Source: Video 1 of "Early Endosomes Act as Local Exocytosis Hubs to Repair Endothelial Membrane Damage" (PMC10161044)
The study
The authors wound the plasma membrane of cultured human umbilical vein endothelial cells (HUVEC) with a two-photon laser, film the cells live, and ask how intracellular compartments behave and whether they take part in repair.

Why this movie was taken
It is one of a set following different organelle markers through a wound. The cell expresses GFP-2xFYVE (green), a marker of early endosomes. The bath contains FM4-64 (magenta), a membrane-impermeable dye used to report loss and recovery of membrane integrity. The buffer presumably contains calcium, though the caption does not say so. Single panel, confocal time-lapse at 37 °C, one frame every 1.98 s; the printed clock runs from -00:02 to 00:55, with wounding at 0 s. The red triangle points to the wound region, a circle of about 2 µm² at the cell edge; white arrows, where present, mark vesicles chosen by the authors. Scale bar 10 µm.

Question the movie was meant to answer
What, if anything, happens to GFP-2xFYVE-labelled endosomes after a laser wound, where in the cell, and when?

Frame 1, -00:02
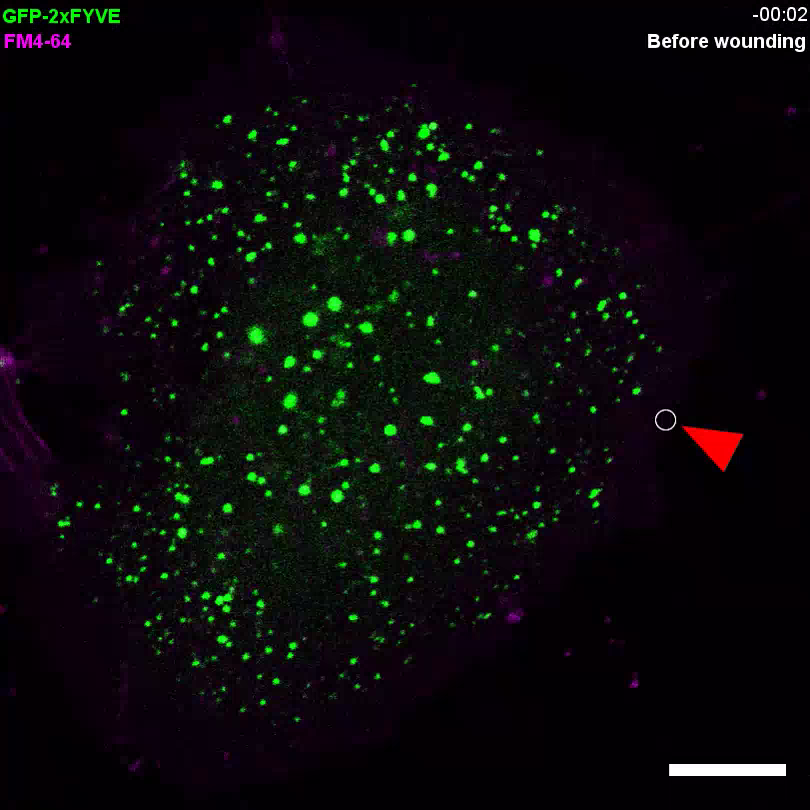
This endothelial cell is intact and its early endosomes are at their resting baseline. The GFP-2xFYVE probe binds PI3P, a lipid that the kinase Vps34 makes on the cytosolic face of early endosomes, so each punctum is an endosome, or a tight cluster, carrying that lipid. Hundreds are scattered through the cell body, with many of the largest toward the middle and mostly small ones toward the margins. That fits the usual pattern in which incoming vesicles fuse and enlarge as they travel inward, though one frame cannot show movement. A faint haze between them is probably unbound probe.

FM4-64 fluoresces strongly only in lipid and cannot cross an intact membrane. It marks the cell surface dimly, with a few brighter spots and fibres and no bright internal staining, so the barrier is sound.

The laser will hit the thin peripheral lamella, where endosomes are sparse; the nearest clear one lies roughly 3–4 µm inward. A breach should let in dye and, if present in the bath, calcium. Endosomes might then move to the wound, fuse with one another or the surface, or stay put. Loss of a punctum alone will be ambiguous: fusion, PI3P loss, probe release, rupture or focus drift could each cause it.

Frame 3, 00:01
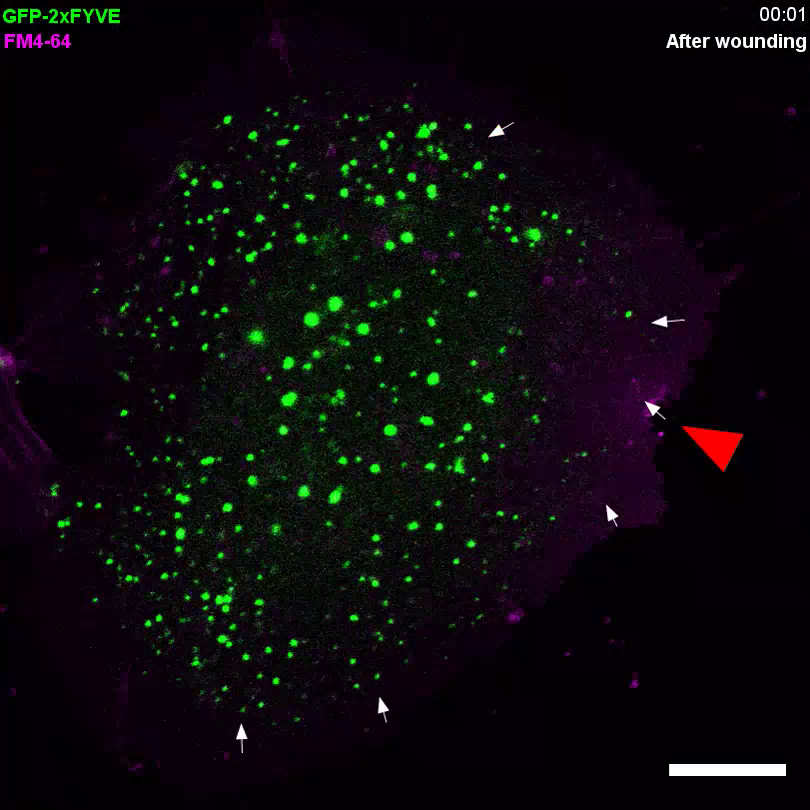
The laser has opened the membrane, and within about one frame interval most early endosomes in the nearby periphery have lost their GFP-2xFYVE signal. The breach shows as a small notch in the cell margin at the target and as FM4-64 brightening there and, more faintly, through the adjoining lamella, where dye is probably reaching internal membranes. Puncta there were essentially unchanged at 00:00; now about three-quarters within roughly 15 µm of the wound are gone, against about an eighth at 15–30 µm and very few beyond 30 µm. Larger central endosomes and those on the far side largely persist, so the effect is graded with distance.

No puncta pile up at the wound or visibly enlarge, which argues against recruitment or merging into bigger endosomes. Typical motor speeds of 1–2 µm/s would also struggle to clear this zone so quickly. A diffusing signal fits better, probably inflowing calcium, perhaps triggering fusion with the plasma membrane. In other work on these cells, low extracellular calcium blocks wound-triggered early endosome exocytosis [PMC11672324]. PI3P loss, probe release or rupture remain possible. The surviving puncta elsewhere make whole-cell focus drift unlikely, though a local height change could contribute.

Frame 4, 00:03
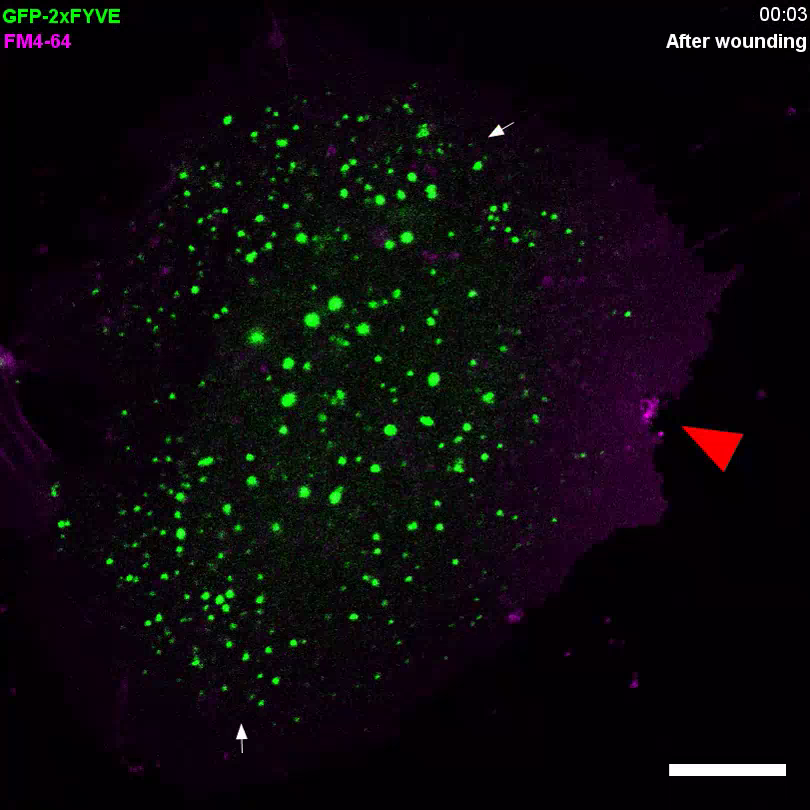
Early endosome loss is now spreading well beyond the wound, but picking out individual organelles. About 19 µm away, one of the largest peripheral endosomes has collapsed to a faint smear within one frame, while the small endosomes clustered around it keep their places and brightness. That argues against local focus drift and against uniform stripping of PI3P or probe. Abrupt fusion with the plasma membrane, dispersing the PI3P and its probe, fits best. In the study's companion recording of another cell (Video S4), pH-sensitive transferrin receptor brightens at most sites where 2xFYVE disappears, as expected when an acidic lumen opens to the outside. No such reporter is present here.

The main losses have moved outward: about one in six endosomes beyond 30 µm goes in this single interval, some roughly 50 µm from the wound, while most large central endosomes stay put. Buffered calcium with the effective diffusion coefficient used to model laser-wounded MCF7 cells, 27 µm²/s [PMC7895973], would spread only about 18 µm in 3 s. Release from stores may therefore help relay the signal, although store release alone may not suffice: histamine, which raises calcium without a wound, does not clear these endosomes (Video S5).

The wound is probably still open: FM4-64 gathers in a compact patch there and brightens across the lamella. No endosomes join that patch, so they are not visibly plugging the hole.

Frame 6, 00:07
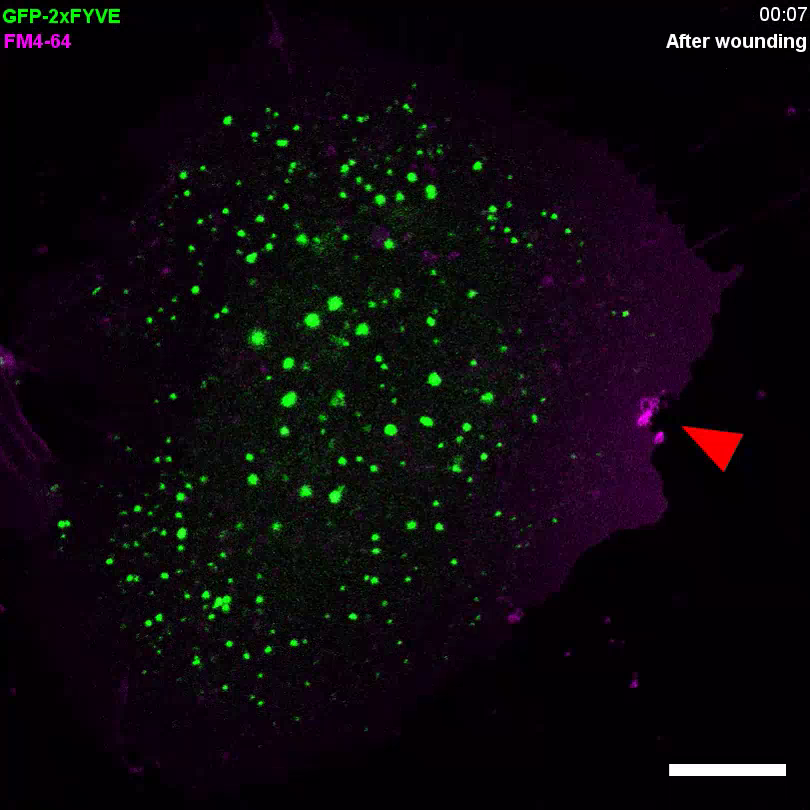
The endosome response has now swept across the cell and is dying down, still one organelle at a time. Small puncta thin out along the far margin, more than 40 µm from the wound, and a bright elongated endosome about 38 µm away disappears by 00:05. Losses also reach inward: a large endosome about 27 µm from the wound shrinks at 00:05 and is gone by 00:07, while its close neighbour neither vanishes nor grows. That argues against the pair merging. The two-step loss could be slower fusion with the surface, but gradual PI3P loss or movement out of focus fits too. The interval to 00:05 still removes about 5% of the visible endosomes; the interval to 00:07 removes under 2%, close to the turnover before wounding.

Most large central endosomes persist, as does a cluster nearer the wound, so distance alone does not set the outcome; fusion competence or closeness to the plasma membrane may.

FM4-64 brightens in the compact wound patch, while the lamella changes little and the cell's total dye is levelling off. Membrane and dye are probably accumulating locally as inflow slows, but resealing is not yet shown. No endosomes gather there.

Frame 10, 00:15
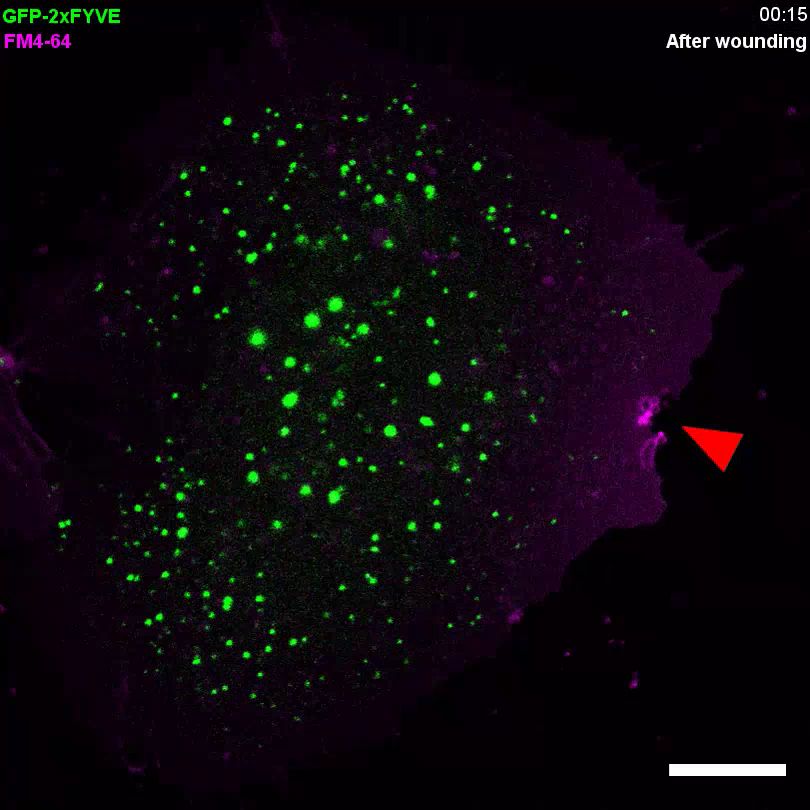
The burst of endosome loss is over: after 00:07 only one or two of the more than 200 visible GFP-2xFYVE endosomes vanish in each interval, no more than between the two frames before wounding. The large central ones barely change, and only scattered smaller puncta fade or disappear. Either the trigger is waning, perhaps as calcium entry stops, or the responsive endosomes near the surface have largely been used up; without a calcium reporter, the movie cannot separate these. The depleted lamella does not refill, so inward endosomes are not being sent there as replacements.

About 40 µm from the wound, a lobed cluster becomes a compact pair by 00:09 and then stays that way. It sheds roughly a third of its signal in that one step, so loss of one member fits better than merging, which would tend to conserve signal.

At the wound, the membrane is still remodelling: by 00:09 an FM4-64-rich loop extends along the edge beside the original patch, then persists. This is probably folded or blebbing membrane, and it carries no visible GFP-2xFYVE. The cell's total FM4-64 has stopped rising since about 00:07, which suggests that dye entry has ended and the hole has probably resealed, though slower entry masked by bleaching cannot be excluded.

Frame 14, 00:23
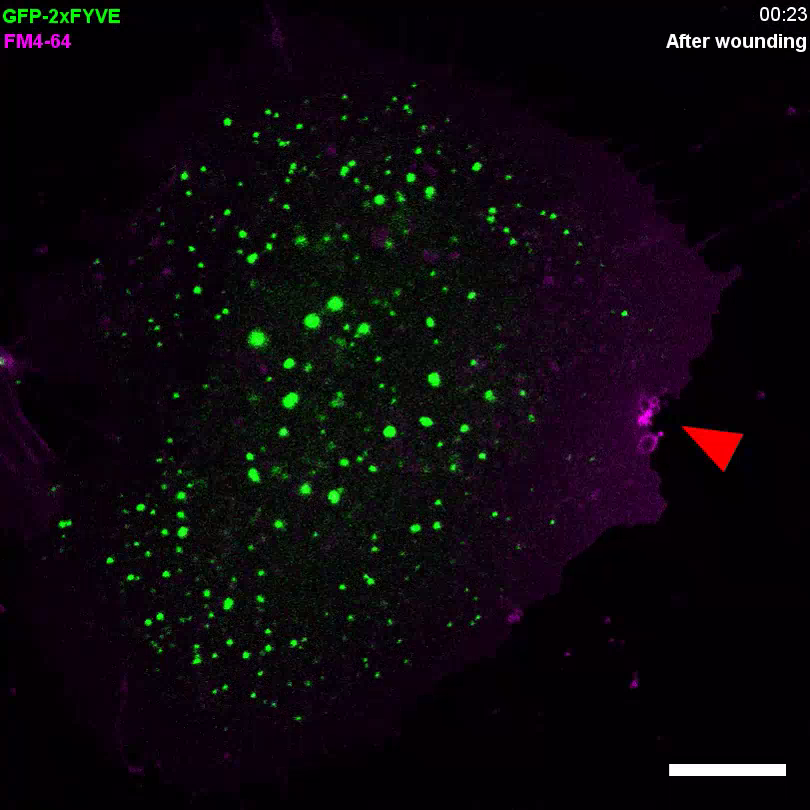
The endosome pool is back to resting turnover: the remaining GFP-2xFYVE endosomes mostly just jitter, and the large central ones keep their positions, size and brightness. A few small puncta fade or appear at about the rate seen before wounding, a turnover that ordinary motility in and out of the focal plane could explain. Stable signal on these survivors also argues against a continuing cell-wide loss of PI3P or of probe binding. The early burst therefore looks like a brief signal acting on a limited responsive pool, although this movie cannot show whether calcium has fallen. The depleted lamella still does not refill.

The wound membrane keeps remodelling. By about 00:19 the elongated FM4-64 loop rounds into a compact ring, roughly 1.5–2 µm across, beside the original patch. It is probably a bleb or a large vesicle in cross-section, and it carries no visible GFP-2xFYVE. The cell's total dye stays level, which fits resealing. Saturation is a weaker explanation, because membranes more than 30 µm from the wound remain at their pre-wound dye level and should have kept filling through an open hole; bleaching could still mask slow entry.

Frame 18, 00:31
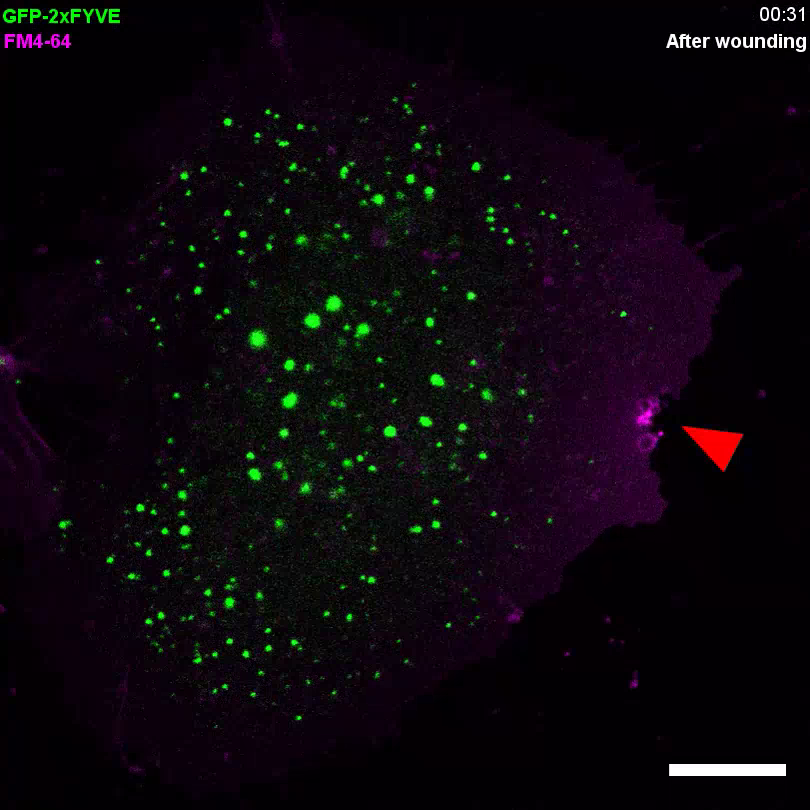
Two sizeable endosomes break this quiet phase. About 29 µm from the wound, a large central one is still bright at 00:27, turns patchy and dimmer by 00:29, and is a faint, ragged smear by 00:31. About 38 µm away, an elongated endosome vanishes between 00:27 and 00:29 while its close neighbours hold. The smear stays in place, so that organelle did not simply travel away sideways. Late fusion with the plasma membrane could disperse PI3P and probe this way, but breakup into small vesicles, rupture or local PI3P loss fits as well. A slight focus shift may contribute, because a few neighbours also dim, yet most large endosomes hold. Losses of this kind show that the central pool is not wholly inert, but their overall rate is no higher than between the two frames before wounding, so nothing ties them to the wound.

At the wound, the FM4-64-rich patch and ring persist with little change and no visible GFP-2xFYVE. The lamella neither refills with endosomes nor gains dye, and the cell's total dye remains level, so resealing is likely though not directly shown.

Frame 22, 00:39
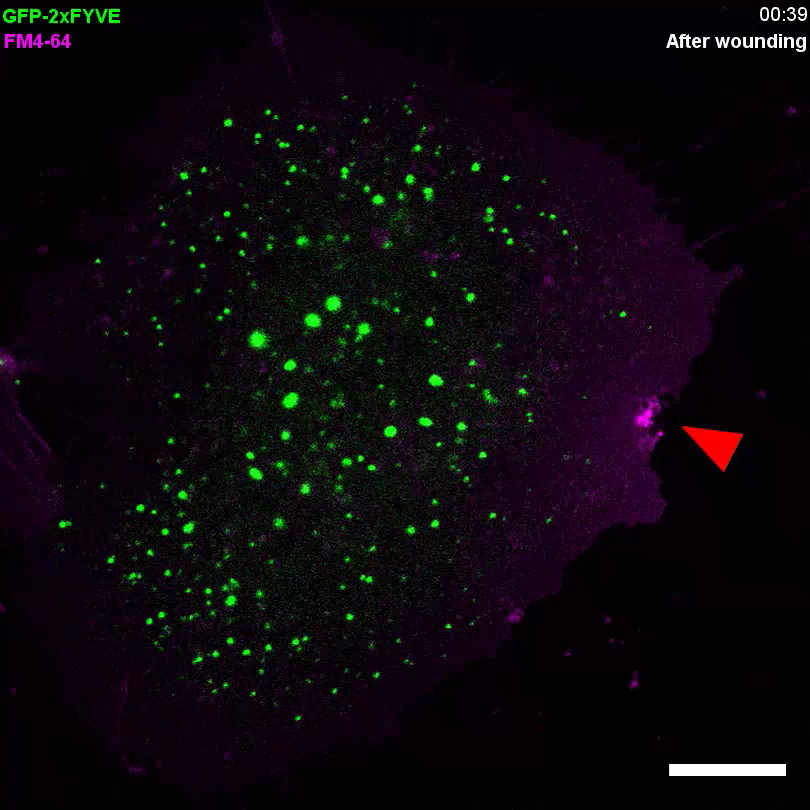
The early endosome pool is now close to a steady state: the large central endosomes keep their places, size and GFP-2xFYVE signal, while smaller ones jitter or flicker in and out of focus. The ragged smear left by the endosome that failed at 00:31 breaks down to a few faint specks within a few seconds and does not re-form. That weakens a brief focus shift as its cause, since its neighbours hold, but fusion with the surface, breakup and PI3P loss all still fit. The lamella near the wound remains depleted, so endosome replacement is not happening on this timescale.

At the wound, the membrane is still remodelling. The FM4-64-rich ring persists at 00:33, then loses its open outline, leaving only a small remnant beside the original patch by 00:39. A bleb probably retracted, collapsed or was shed, though it may have left the focal plane. The patch itself stays, and dye in the lamella shows no clear further rise, which is compatible with resealing without proving it.

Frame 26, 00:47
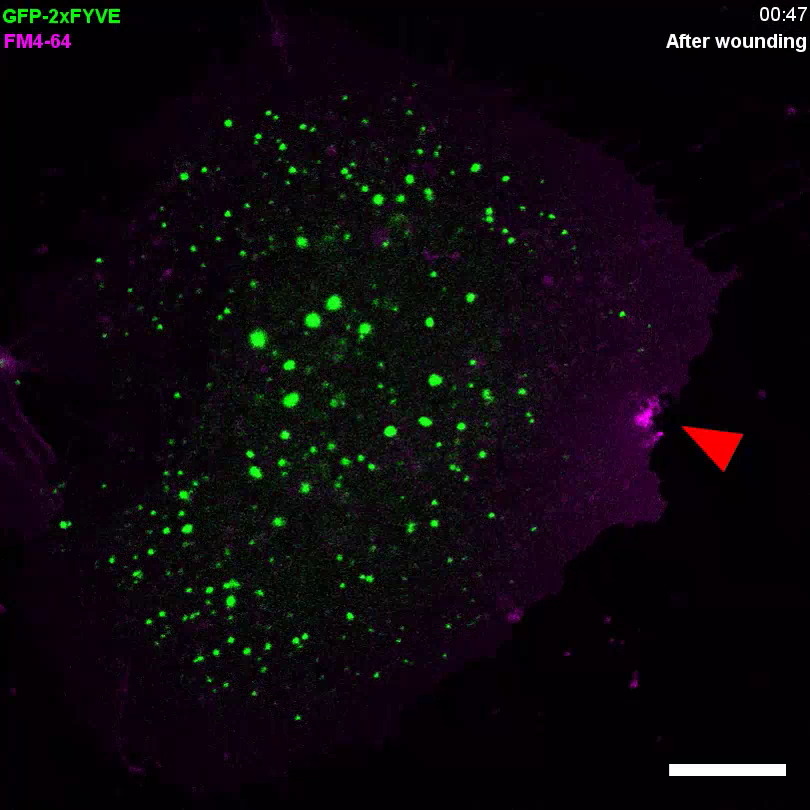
The early endosome pool stays close to steady state: the large central endosomes keep their place, size and GFP-2xFYVE signal, while smaller ones jitter or flicker as they probably move through the focal plane. PI3P and probe binding on these survivors therefore remain stable. One modest exception lies about 23 µm from the wound, where a compact endosome becomes patchy over several seconds while its close neighbour holds. Its summed signal is largely kept, so the organelle seems to spread out rather than disappear: a change of shape, tubulation, breakup or a small vertical movement explains it better than PI3P loss or surface fusion, and nothing ties it to the wound.

The lamella does not refill, so the endosomes lost in the first seconds are still not replaced. At the wound, the FM4-64-rich patch and its small remnant persist without gathering GFP-2xFYVE, and dye in the lamella shows no clear rise. The membrane there looks settled, but that does not by itself prove it has sealed.

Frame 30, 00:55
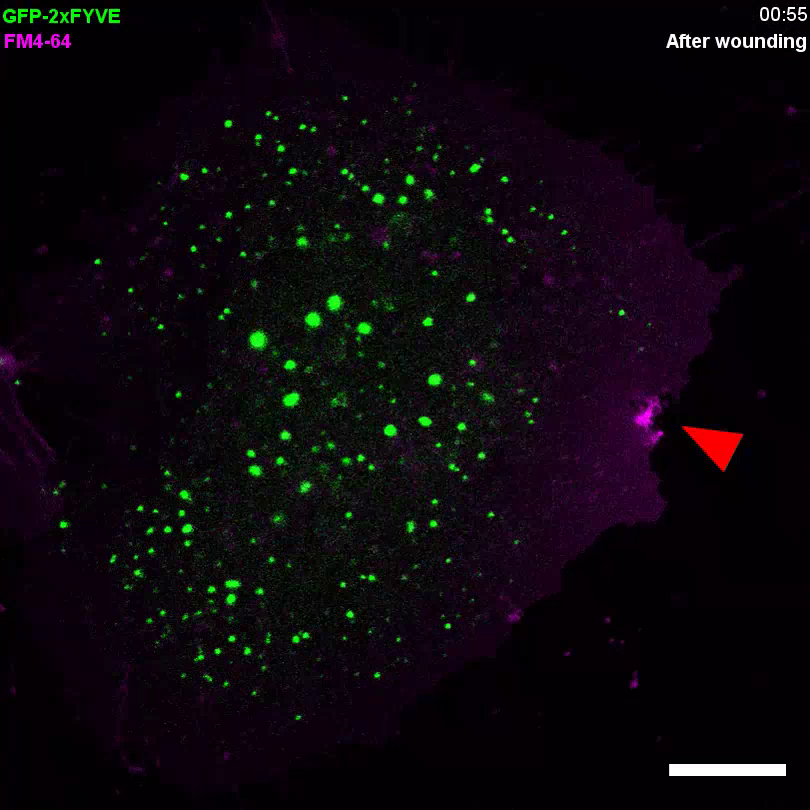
By the end of the movie, the early endosome pool has settled into slow turnover rather than a renewed wound response. The large central endosomes hold their place and GFP-2xFYVE signal. About 34 µm from the wound, one medium endosome dims over several seconds to a faint patch by 00:55, while a small punctum a few micrometres away appears at 00:51 and brightens. Movement through the focal plane could explain both, though gradual PI3P loss is also possible for the first. Further toward the far margin, a lobed endosome cluster tightens into a smooth oval and brightens. Simple merging would conserve its signal, so movement into the focal plane probably contributes, with or without local fusion.

The depleted lamella has not refilled, and the FM4-64-rich wound patch persists without GFP-2xFYVE. Total dye has been level since about 00:07, while it slowly falls near the wound and creeps up at 20–30 µm. That looks like redistribution of a closed pool and supports resealing. Overall, wounding is followed by rapid, selective loss of peripheral endosomes rather than their visible recruitment to the hole. Fusion with the plasma membrane is the best explanation, supported by the transferrin receptor signal in Video S4, but neither exocytosis nor its contribution to repair is measured in this cell.

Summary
Early endosomes carry PI3P on their cytosolic face, which GFP-2xFYVE binds. Before wounding (-00:02), hundreds of them fill the endothelial cell and FM4-64 is excluded. The laser breaches the peripheral lamella. By 00:01 a notch opens in the margin, FM4-64 brightens there, and about three-quarters of endosomes within about 15 µm lose their signal, with no visible gathering at the hole. By 00:03 the losses reach about 50 µm. They pick out individual organelles while close neighbours persist. By about 00:07 the burst is over and the loss rate is back to that seen before wounding. Most large central endosomes hold; later losses, such as two at 00:27–00:31, are not clearly wound-linked. The depleted lamella never refills. Total FM4-64 stops rising at about the same time, which suggests resealing. FM4-64-rich membrane collects at the wound. A loop beside it becomes a ring by about 00:19 and is largely gone by 00:39, while the patch persists to 00:55. Inflowing calcium probably triggers fusion of a responsive endosome pool with the plasma membrane: low calcium blocks this exocytosis in HUVEC [PMC11672324], and an ionophore triggers it without injury in another study [PMC10667805]. Neither calcium nor fusion is measured here.

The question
Largely. The movie clearly shows where and when endosomes lose signal: near the wound by 00:01, across distant margins by 00:03–00:07, then only background turnover. Comparing 00:00 with 00:03 shows the main loss, and 00:23 to 00:55 shows no refilling. No GFP-2xFYVE accumulates at the wound, which argues against visible recruitment of labelled endosomes as a plug, although membrane that had lost PI3P would be unseen. What happens to each endosome is less clear from this movie alone. Abrupt, single-organelle loss favours exocytosis, and in Video S4, another cell, pH-sensitive transferrin receptor brightens at about 70% of the sites that lose 2xFYVE but under 10% of those that keep it. Unwounded neighbours in that recording keep most of their endosomes. Rupture, local PI3P loss or movement out of focus could still explain some losses. One cell cannot show a role in repair. The early plateau in dye supports resealing without proving it.

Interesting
First, endosomes vanish about 50 µm away within roughly 3 s. Calcium release from stores may help relay the signal (high confidence in the rapid spread, low in the mechanism), but histamine, which raises calcium without a wound, does not clear these endosomes (Video S5), so the size of the calcium rise or some other wound signal may matter. Combine a calcium reporter with wounding after store depletion.

Second, neighbouring endosomes have different fates, and one punctum about 10 µm from the wound appears to survive from 00:01 to 00:55. Endosomes may differ in fusion machinery or in distance from the plasma membrane (high confidence in the selectivity, low in its cause). Use TIRF with a pH-sensitive luminal cargo to ask whether survivors lie deeper, and a PI3P-independent endosome marker to detect probe loss, alongside candidate SNARE or synaptotagmin knockdowns.

Third, the FM4-64-rich loop rounds into a ring and disappears while the patch stays. A bleb may have been retracted or shed (high confidence in the shape change, low in its fate). Fast volumetric imaging with annexin and ESCRT-III markers could distinguish these, with ESCRT-III depletion testing shedding.

